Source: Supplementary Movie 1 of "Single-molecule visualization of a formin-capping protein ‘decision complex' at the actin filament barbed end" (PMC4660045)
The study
The authors use multi-wavelength single-molecule TIRF microscopy with purified proteins, no cells, to study how the formin mDia1 and capping protein act on the barbed ends of actin filaments.

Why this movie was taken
It belongs to the first part, on the oligomeric state of mDia1; capping protein is not part of this experiment. Rabbit muscle actin (1 µM, 10% labelled with AF488, shown blue to cyan) was mixed with 3 µM profilin and SNAP-tagged mDia1 that had been reacted with two dyes at once, 549 (yellow) and 649 (red). Labelling is incomplete: about 0.39 (549) and 0.17 (649) dye per subunit, so some formin is dark. In the paper's merged images the 549 and 649 channels are slightly offset, so one molecule with both dyes should appear as adjoining yellow and red spots. Single panel, circular field 61 µm across. Playback 31× real time; the general imaging protocol took images every 5 s, but the interval is not given for this movie. No clock or scale bar is seen in the two frames checked.

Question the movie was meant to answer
Where are the yellow and red formin signals relative to the filaments, which colours occur together, and does this change over time?

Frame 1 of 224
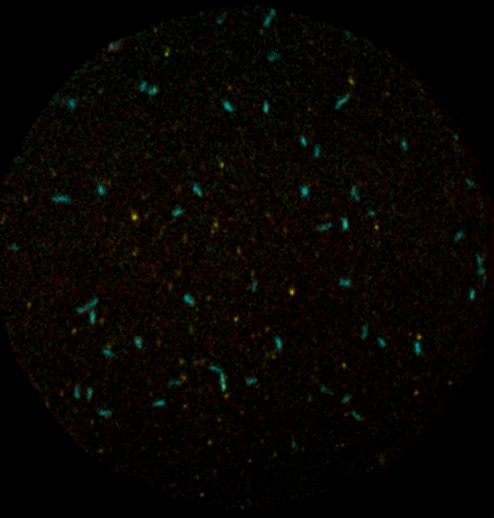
Purified actin is assembling into filaments in the presence of profilin and mDia1. Known from other work, profilin binds actin monomers, suppresses spontaneous nucleation and delivers monomers to the fast-growing barbed end. There, the formin's FH2 domains encircle the end and step along as subunits add, while its FH1 domains feed in profilin-actin. The two-dye labelling probes how many mDia1 subunits travel together: subunits of one stable complex should sometimes carry both dyes and move as a pair on a growing end. For a randomly labelled dimer, I would expect both dyes on only about 13% of molecules, so single-dye complexes would not argue against a dimer.

The system appears to be early in assembly. About 40 separate filaments, mostly 1 to 2 µm long, are scattered across the surface. Almost all 549-mDia1 spots lie away from them: only about 1 in 30 is close to a filament, no more than chance would give. Most are therefore probably formin stuck to the glass or briefly near it, and one frame cannot tell which filaments formin nucleated and which formed spontaneously. The 649-mDia1 signal is sparse and near background, as its lower labelling would favour, and I see no convincing two-dye pair at a filament end. Filaments without visible formin may carry dark mDia1 or none.

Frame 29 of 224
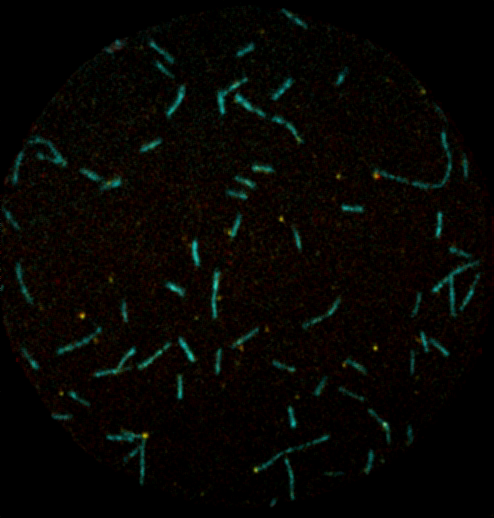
MDia1 is now riding on the ends of a few filaments and driving them to grow much faster than the rest. One filament near the rim has reached roughly 13 µm, while most are about 2 to 5 µm. 549-mDia1 sits at one of its ends, with 649 signal adjoining at a constant small spacing, and this pair has stayed with the end as the filament lengthened and moved. A second filament, about 10 µm long, likewise keeps a 549 spot at its tip, with no clear 649 partner. Continuous attachment during growth is the signature of processive elongation, which suggests that these are barbed ends fed by FH1-delivered profilin-actin. The two-dye tip is the first candidate for several subunits travelling as one complex.

Most filaments are growing more slowly without visible formin. Only about 19% of randomly labelled dimers should be dark, so many of these filaments probably arose spontaneously and have free barbed ends. More filaments are visible now, so nucleation or landing continues.

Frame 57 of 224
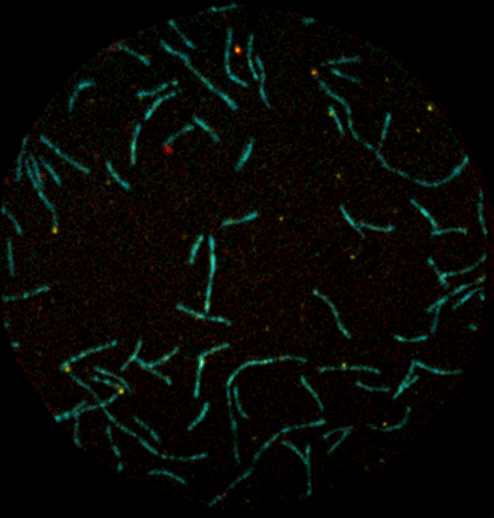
MDia1 is still driving fast elongation from the ends it occupies. The longest filament has roughly doubled to about 27 µm with its formin still at the tip. Its curved rear part near the rim keeps a similar length while new filament appears between that curve and the formin, supporting insertion at a formin-held barbed end. The tip still carries mixed 549/649 signal, so those subunits have probably travelled together for over 10 µm of growth.

At lower left, another 549-mDia1 has stayed on the tip of a filament now over 20 µm long. The lower filament flagged earlier has reached nearly 20 µm and kept its 549 spot until its tip ran to the bottom rim; the spot is no longer clear there, most simply because the end is leaving the field, though bleaching or release could also explain it. Most filaments without visible formin gained only a few micrometres, as expected for free barbed ends. One long, unmarked filament may carry dark mDia1. Bright two-dye spots away from filaments are brief, probably unbound complexes or aggregates.

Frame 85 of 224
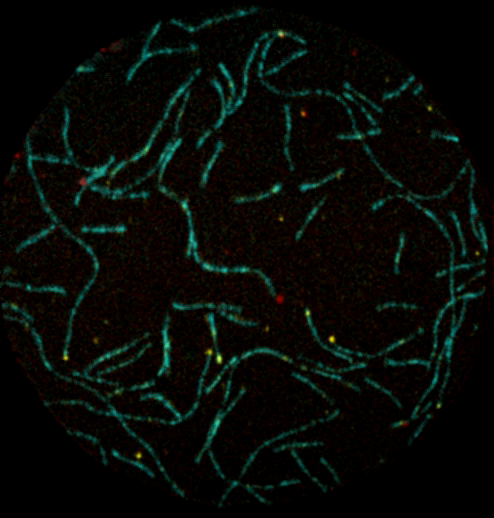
Several mDia1 complexes are elongating filaments processively, and the tips now include 649-only, 549-only and two-dye formin. The longest filament has grown from about 27 to 40 µm with formin still on its tip, near the top rim. Both dyes are still there, at the same small spacing as before, and the 649 signal has only weakened slightly near the rim. Those subunits have therefore probably stayed together while the end made more than 30 µm of filament, strong evidence for a stable complex. Toward the left, two 549-mDia1 tips have each stayed on their ends while their filaments grew from roughly 10 µm to 25-30 µm. The 20 µm lower-left filament noted earlier carried its formin toward or past the rim.

In the upper left, a 649-mDia1 spot has joined or arrived with a short filament and stays on its lengthening end. Another appeared on a central filament partway through the interval and advanced with its tip; capture from solution or arrival with a mobile filament could explain that.

A two-dye spot also landed off the filaments, right of the upper centre, and has not moved since, so it is probably a complex stuck to glass. Single-dye tips are expected from incomplete labelling, so they do not argue against dimers. Most unmarked filaments remain short.

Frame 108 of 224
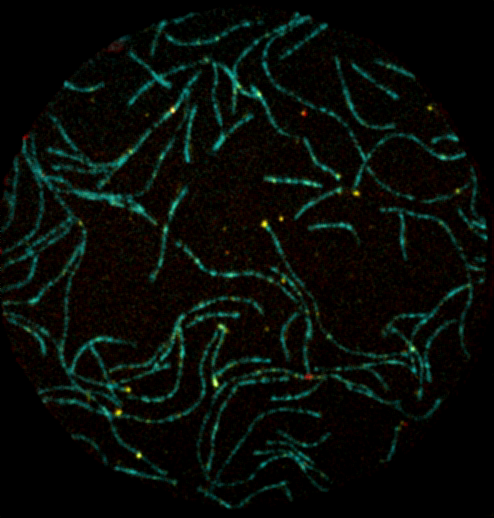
MDia1 keeps elongating filaments rapidly, and single-dye complexes of either colour do so at similar speed. The central filament has roughly doubled, from about 14 to 26 µm, with 649-mDia1 moving ahead on its tip throughout. A 549-mDia1 beside a filament in the lower centre, which I overlooked as a tip, has advanced into the open centre as its filament grew from about 12 to 27 µm. If frames are 5 s apart, these are roughly 40 and 50 subunits per second, the faster probably helped by filament sweeping. Work with similar actin and profilin found about 44 per second for mDia1 (PMC4660058). Neither tip gained the other colour, giving no sign of exchange with dissolved formin.

At lower left, two separate 549-tipped filaments came close enough for their signals to merge briefly, then parted, so brief overlap alone does not show shared assembly. Another 549 spot has stayed on a short filament that gained little, perhaps inactive formin or an aggregate. The longest filament's formin kept both dyes until it reached the upper rim, then went out of sight, most simply by leaving the field. Unmarked filaments gained at most a few micrometres.

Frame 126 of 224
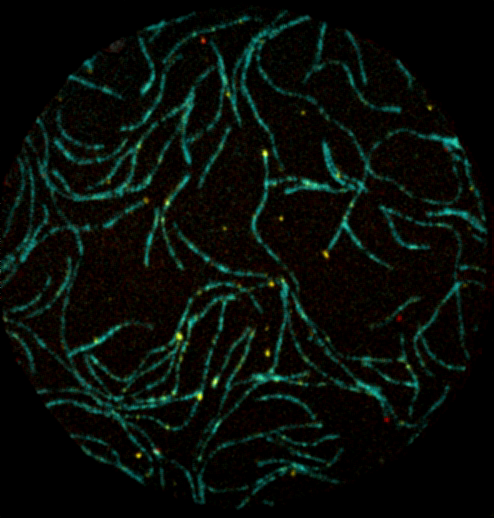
MDia1 stays locked to the ends it drives, and tips of either colour keep almost the same pace. At least five 549-mDia1 tips (two at lower left, one rising through the open centre, one below it, and one on the looped filament at right, which I had not singled out) and the 649-mDia1 tip of the central filament each advanced about 8 to 11 µm. At 5 s per frame that is roughly 35 to 45 subunits per second. This uniformity suggests a common functional state supplied by profilin-actin, whichever subunits carry dye.

None of these tips visibly lost its formin or convincingly gained the second colour, which argues for slow release and little subunit exchange, although low labelling could hide some. Another 549-mDia1 tip has emerged from the left-hand bundle.

The fixed two-dye spot right of the upper centre gives a useful comparison. Its 649 signal vanished in one step while its 549 signal stayed unchanged in place, as bleaching of a single dye would do; loss of one colour therefore need not mean loss of a subunit.

By contrast, one 549 spot landed in the lower centre and then stayed still as filaments swept by, so it is probably stuck to glass. The one on the short filament still hardly moves, supporting inactive or surface-bound formin.

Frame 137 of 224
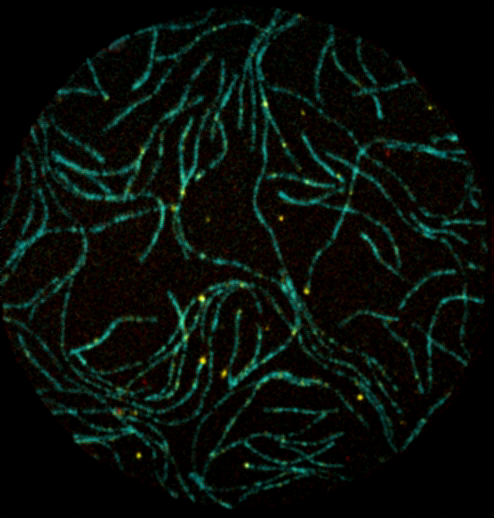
MDia1 remains processive, even on ends that have now made tens of micrometres of filament. The 549-mDia1 tip in the open centre, which has run upward to meet the upper bundle, and the one on the looped filament at right each advanced about 5 to 6 µm. At 5 s per frame that is still roughly 35 to 40 subunits per second, with no sign of running short of profilin-actin. A further 549 tip near the bottom, which I had not singled out, advanced about 6 µm with its filament extending behind it.

The 649-mDia1 on the central filament ran on toward the lower-right rim, then disappeared, through exit, bleaching or release. No tip convincingly gained the other dye.

The immobile 549 spot in the lower centre kept a steady signal while filaments passed over it, then lost it abruptly, within about two frames, so a dye bleached or the formin left the glass. The spot by the short filament stayed nearly still as that filament shifted, favouring surface attachment. A new 549 spot at lower right, not clearly on a filament, cannot yet be classified.

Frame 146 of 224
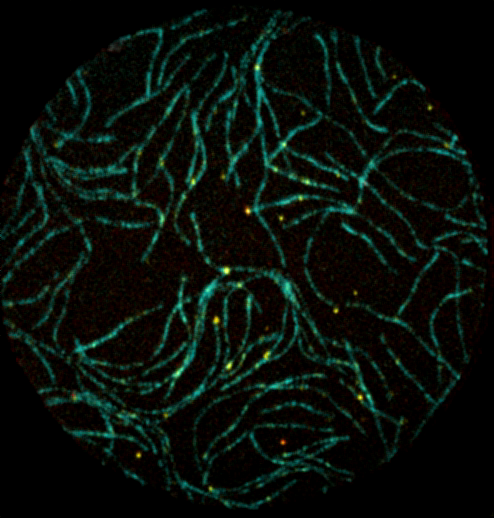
A two-dye mDia1 complex has now apparently engaged a filament end and is carrying both dyes as it moves. The 549 and 649 signals appear together at the left end of a filament just right of centre, which carried no visible formin before. They then advance about 4 µm with new filament trailing behind, near 40 subunits per second if frames are 5 s apart, matching single-dye tips. Appearing and travelling together at that pace argues for a preassembled complex of at least two subunits captured by a barbed end, rather than chance overlap. It cannot show how many subunits are present.

Two other two-dye spots contrast with it: one sat still on the central bundle and then vanished, the other remains fixed near the bottom, so they are probably surface-bound.

Established 549-mDia1 tips, including the one in the upper bundle and the one on the looped filament at right, gained another 4 to 5 µm without visible dye exchange. The 549 spot left unclassified at lower right has not moved, favouring glass attachment.

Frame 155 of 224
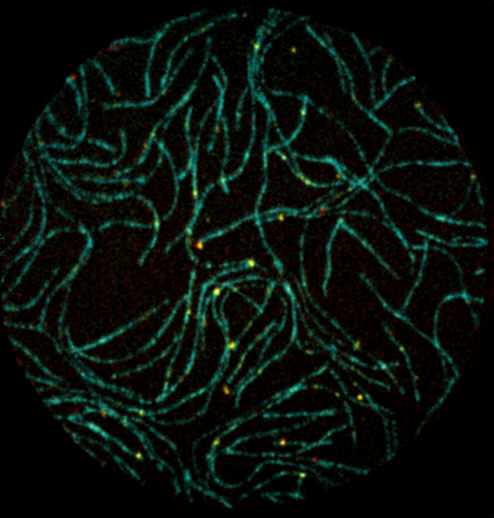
The two-dye mDia1 complex remains locked to its filament end, a clear second case, after the longest filament, of several subunits travelling as one unit. Its 549 and 649 signals advance another 7 µm together, bringing the total to about 11 µm, and the filament trails continuously behind. Both signals hold steady, with no sign of subunit loss. At 5 s per frame the tip would exceed 50 subunits per second, faster than before. Sideways motion of the filament probably adds to that, because single-dye tips such as the one on the looped filament at right gained only about 5 µm.

549-mDia1 tips in the central arch also advanced, without visible dye exchange. Near the bottom, a 649-only spot appeared and crept about 4 µm along a filament, probably a newly seen tip. Another 649 spot, right of centre, travelled 4 to 5 µm toward the centre alongside filaments, so it is probably a tip as well.

By contrast, one 649 spot on the central bundle stayed still and then vanished. Like the fixed two-dye spot near the bottom, it was probably stuck to glass.

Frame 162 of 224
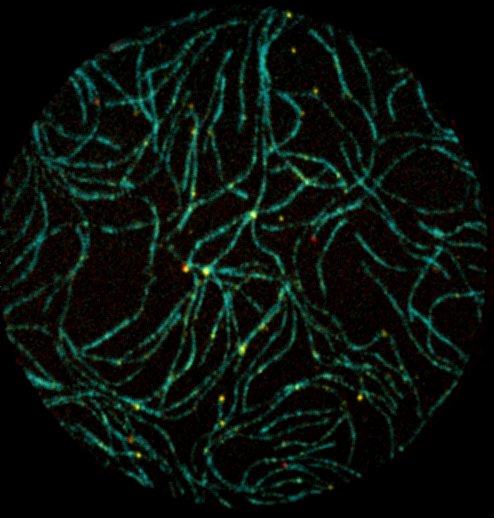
MDia1 complexes continue processive elongation, and the two-dye complex still keeps both dyes on its end. It advances about 3.4 µm, turning downward with its filament behind it, for a total of roughly 14 to 15 µm. At 5 s per frame that is about 35 subunits per second, supporting my guess that sideways filament motion inflated the previous rate. A second two-dye spot appeared briefly beside this tip, off any clear filament, without displacing it; it was probably an unbound complex.

One 549-mDia1 tip from the central arch swung upward and extended to meet crossing filaments, while a neighbouring 549 tip advanced about 3 µm to near the two-dye tip. These meetings produced no convincing dye exchange.

The 649 tip near the bottom advanced nearly 4 µm more, confirming it as processive. The 649 spot right of centre moved a further 3 to 4 µm and now sits at an apparent filament end.

The fixed two-dye spot near the bottom lost both its 549 and its 649 signal together, within about two frames, after holding both steadily. Two dyes bleaching together by chance is unlikely, so the whole complex probably left the glass as one unit.

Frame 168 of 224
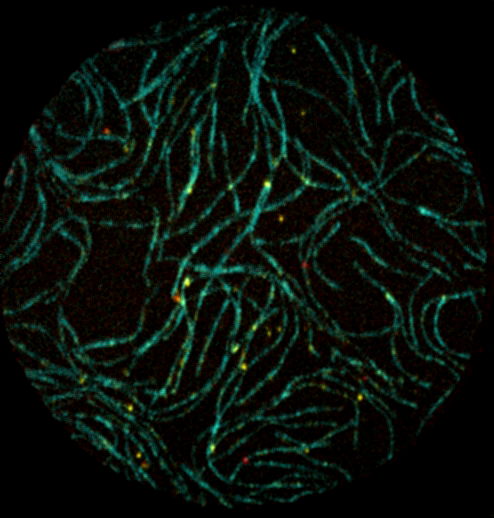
The two-dye mDia1 complex keeps elongating its filament without losing either dye, now over roughly 18 µm in total. It advances nearly 4 µm. Its 549-to-649 balance fluctuates, but both dyes remain at the latest frame, so a stable multi-subunit complex still fits best.

The neighbouring 549-mDia1 tip is a useful test of exchange. It lingered where filaments cross, then shifted and turned down close to the two-dye tip. The two stayed about 2 to 3 µm apart, and it gained no clear 649 signal, so proximity has not caused visible mixing. Its stall may mean that crossing filaments hindered the end or that the growing filament bent behind it.

The upper 549 tip, another at right of centre and the 649 tip near the bottom each moved about 4 to 5 µm, although filament sweeping probably inflates the fastest. The 649 spots right of centre and at upper left also moved steadily, supporting mobile tips, while isolated 549 spots stayed fixed, probably on glass.

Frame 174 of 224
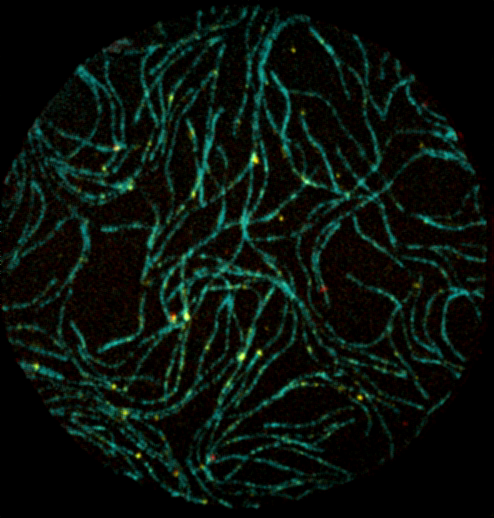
MDia1 keeps hold of its filament ends even where forward travel stalls, as the two-dye complex shows. It moves about 2 µm, then nearly stops beside crossing filaments, while its trailing filament bows into a rounded arc. This probably means that the formin goes on inserting subunits at an obstructed or transiently stuck end, so the new length buckles the filament, although sideways filament motion could contribute. Both dyes remain at the tip through the pause.

The neighbouring 549-mDia1 tip advances about 4 µm and then also pauses, only about 1.6 µm from the two-dye tip. It still gains no clear 649 signal, strengthening the case against rapid subunit exchange.

Freely moving tips keep going: the upper 549 tip and the 649 tips right of centre and near the bottom each move roughly 4 µm, or about 45 to 50 subunits per second if frames are 5 s apart. Isolated 549 spots remain fixed, consistent with attachment to glass.

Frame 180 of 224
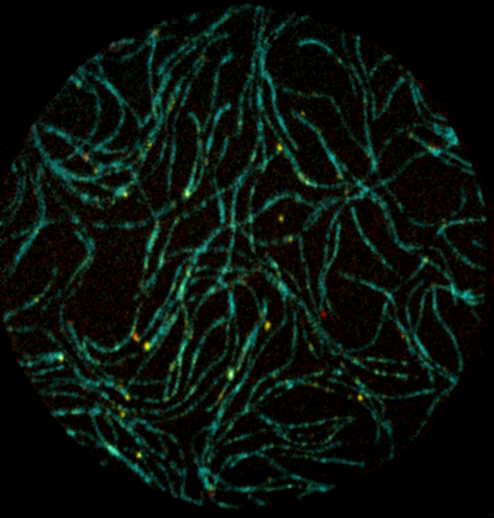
The two-dye mDia1 complex has moved past its stall and keeps both dyes through a very close encounter with the neighbouring 549-mDia1. The bowed filament behind it straightens as the tip shifts forward. After a brief slowdown, the tip moves off again, about 5 µm in all. At 5 s per frame that would exceed 60 subunits per second, so straightening and sideways motion of the filament probably add to true insertion. The straightening supports my guess that the stall had stored newly made length as a bend.

The 549 tip advances about 6 µm, and the two signals practically merge before parting to about 2 µm. The original complex still carries 549 and 649, and its neighbour no clear 649. Even near contact has therefore caused no visible subunit swapping, favouring stable, independent complexes.

Elsewhere, the upper 549 tip and the 649 tip right of centre each gain about 3 µm, roughly 40 subunits per second. The lower 649 tip is nearing the rim, while several isolated 549 spots remain fixed.

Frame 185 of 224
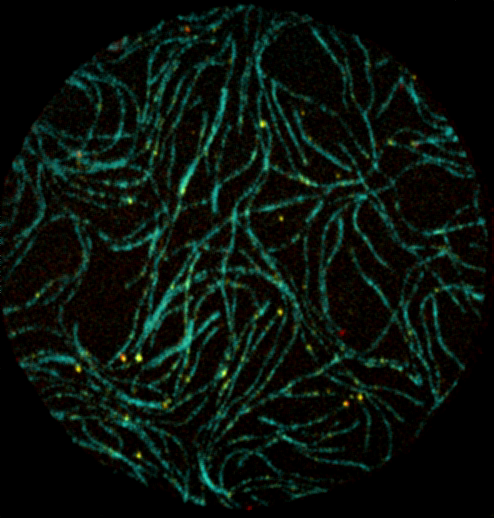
MDia1 complexes stay separate through a second close meeting, again with no sign of shared subunits. The two-dye complex creeps about 3 µm toward the lower-left bundle while the neighbouring 549-mDia1 tip closes in, and the signals nearly merge midway. They then part by about 2 µm. Both dyes leave with the original tip, and the neighbour still shows no clear 649, so I still read these as stable, independent complexes. The neighbour's net gain is only about 2 µm because it swings back sideways, probably as its flexible filament is displaced rather than because insertion slowed.

The upper 549 tip and the 649 tip right of centre each move about 3 to 4 µm, and the lower 649 tip runs about 5 µm along the bottom rim, so processive ends of either dye persist. At lower left, another 549 spot shifts about 2.5 µm, probably on a filament end. The isolated 549 spots remain fixed. A two-dye spot newly seen beside one of them cannot yet be classified.

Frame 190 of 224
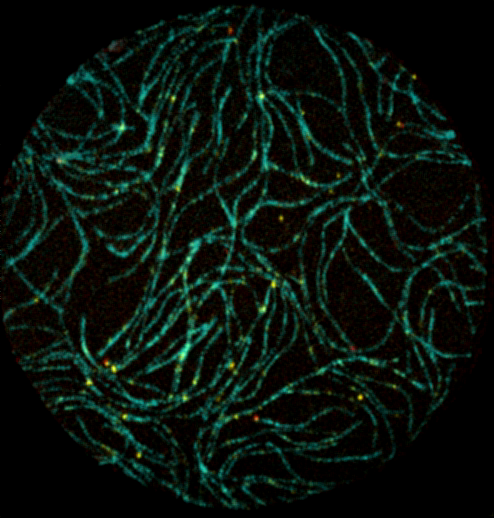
The two-dye mDia1 complex keeps its identity while it and the neighbouring 549-mDia1 travel side by side. They come almost into contact early on, separate, then continue toward the lower-left bundle about 1 to 1.5 µm apart. The two-dye tip gains only about 2 µm, perhaps hindered by the filaments ahead; its 549 signal is weaker at the end but still present. The neighbour gains about 3.5 µm without clear 649.

A second two-dye spot, at upper right, moves about 3 µm with both dyes, apparently at a filament end. If so, it is a further growing end, besides the early longest filament, on which both dyes travel together. The upper 549 tip and one in the central arch each gain about 3.5 µm, and the 649 tip right of centre about 2.4 µm.

A 649-mDia1 appears at an existing filament end near the bottom but makes no net advance, so barbed-end capture is unproven. The unclassified two-dye spot stayed fixed, then vanished, so it was probably surface-bound. The lower 649 tip disappeared at the rim.

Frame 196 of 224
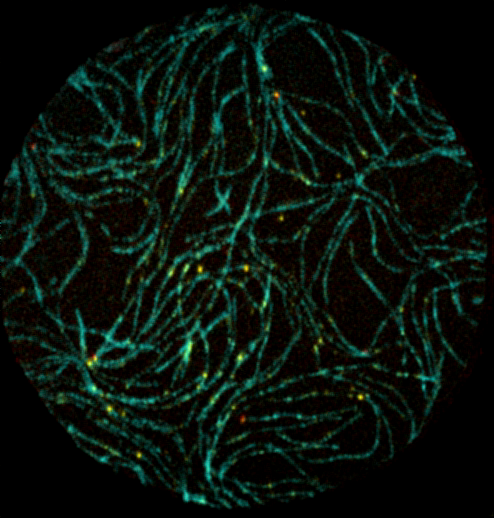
The two-dye mDia1 complex and its 549-mDia1 neighbour stay processive but are slowed where filaments cross at lower left, and their ends slide past each other there. The tips converge and their signals overlap for most of the interval. They then lie almost touching, less than 1 µm apart, with the neighbour now ahead. The two can still be told apart: the neighbour has kept its brighter 549 signal, while the 649 again sits beside the dimmer 549 spot, as before the meeting. That favours two complexes passing without visible exchange, although the contact is too close to be a strict test.

Freely moving 549 tips keep their pace: the upper one and one in the central arch each advance 3.5 to 4 µm, about 45 subunits per second at 5 s per frame. The second two-dye complex, at upper right, seems to travel another 4 µm, although faintly.

The recently noted 649 near the bottom holds still, then shifts about 1.7 µm with its filament end, making end attachment more likely. Another 649 spot appeared in the upper field and soon vanished, probably a brief surface visit.

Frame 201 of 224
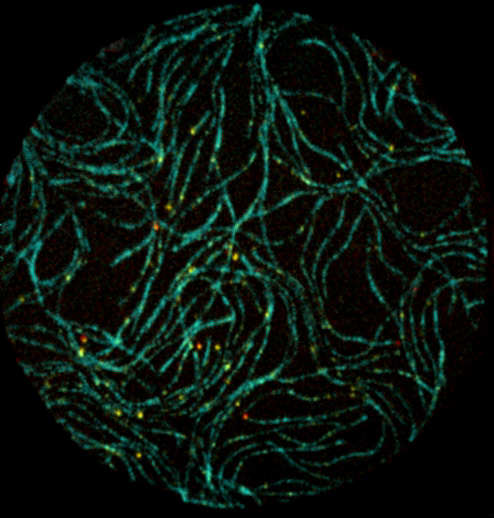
The two-dye mDia1 complex comes out of its closest encounter with both dyes still together. Its signals and those of the 549-mDia1 neighbour fuse into one bright spot midway, then part by about 1.7 µm. 649 with adjoining 549 leaves on one side, while the other spot shows no clear 649 and is again the brighter in 549. The simplest reading is that two stable, multi-subunit complexes slid past each other without visible exchange, although a balanced swap of 549 subunits or any swap of dark ones would be invisible.

Unobstructed ends keep elongating: the 649 tip right of centre advances about 4 µm with its filament trailing, and a 549 tip rises nearly 3 µm toward the top rim. The 649 near the bottom again makes little net progress, so its end may be held or inactive.

Two further two-dye spots have just appeared near filaments, one left of centre and one lower down. They may be preassembled complexes arriving, but their attachment cannot yet be judged.

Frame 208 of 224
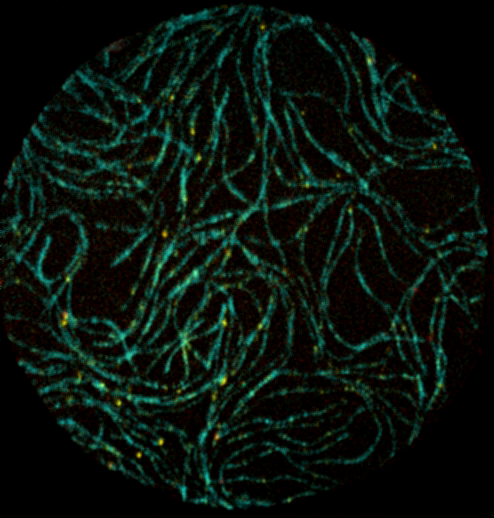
The two-dye mDia1 complex still moves processively with its 549-mDia1 neighbour close by. The two tips shift about 4 µm up the left side together, the two-dye one trailing a curved filament. They touch briefly early on, part by nearly 2 µm with 649 still on the same tip, then close again until the signals practically fuse. Repeated separation without a clear 649 gain by the neighbour still favours stable complexes, but the final overlap cannot yet be assigned.

Other ends keep elongating: the 649 tip right of centre and a 549 spot at lower left each advance about 4 µm, near 45 subunits per second at 5 s per frame. A 549 spot at upper right runs over 5 µm, perhaps helped by filament sweeping. The slow 649 near the bottom has now moved about 4 µm, apparently with its filament end, so "held or inactive" no longer fits well, though sliding could contribute.

Both newly arrived two-dye spots vanished at once, and another at lower left was equally brief, suggesting unproductive visits rather than end capture.

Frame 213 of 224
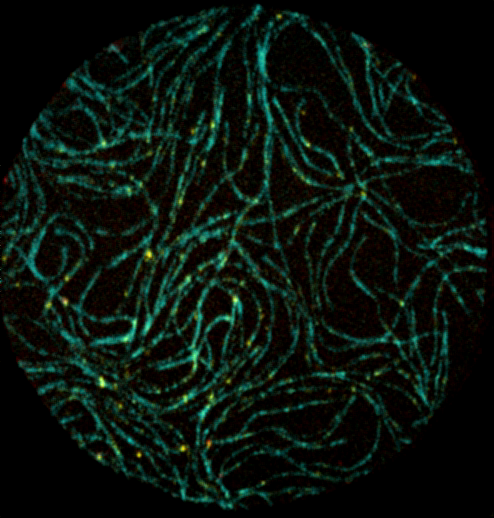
The two-dye mDia1 complex separates again from its 549-mDia1 neighbour, so the final overlap I could not assign last time was another near pass. They stay about 1 to 1.7 µm apart, then part to roughly 2 µm. The tip with 649 makes a net advance of about 2 µm, while its neighbour moves about 3 µm without clear 649. The two-dye tip's own 549 is weak midway, but mixed signal is visible again at the end, so stable complexes still fit best, although exchange of 549 or dark subunits would be invisible.

Three 549 tips, in the left-central bundle, the central whorl and at lower left, each move about 3 µm, roughly 40 to 50 subunits per second at 5 s per frame. The filament behind the whorl tip stays fairly straight while a separate, strongly curved filament crosses beside it, so that bend says nothing about insertion at this tip. The 649 near the bottom gains only about 1 µm, so its activity remains uncertain. The 649 right of centre is no longer clear, through bleaching, release or movement out of the TIRF layer.

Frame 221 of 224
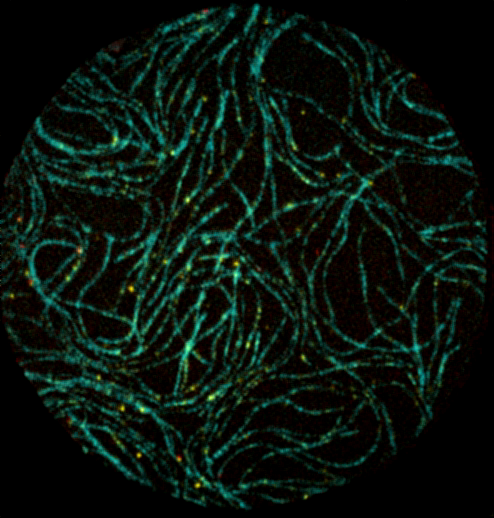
MDia1 stays processive to the end of this interval. A 549-mDia1 tip left of centre, the whorl tip and another near the bottom each move about 4.5 to 5 µm, or 40 to 50 subunits per second at 5 s per frame. At lower left, a moving 549 tip overlaps a fixed 549 spot, then leaves it behind, a clear contrast between end-bound and probably glass-bound formin. On the looped filament at left, a 649 spot follows the curve for about 5 µm, probably as a tip.

The original two-dye complex and its 549 neighbour merge early, then move on toward the left rim, where they separate again by about 1 to 1.5 µm. The neighbour leads without 649, and the 649 follows with weaker 549 beside it, a net advance of nearly 5 µm. The merger leaves some doubt about which 549 is which, but once more the 649 stays on one of the two tips only, with no sign of exchange.

The slow 649 near the bottom is no longer clear, and a new two-dye spot there cannot be classified.

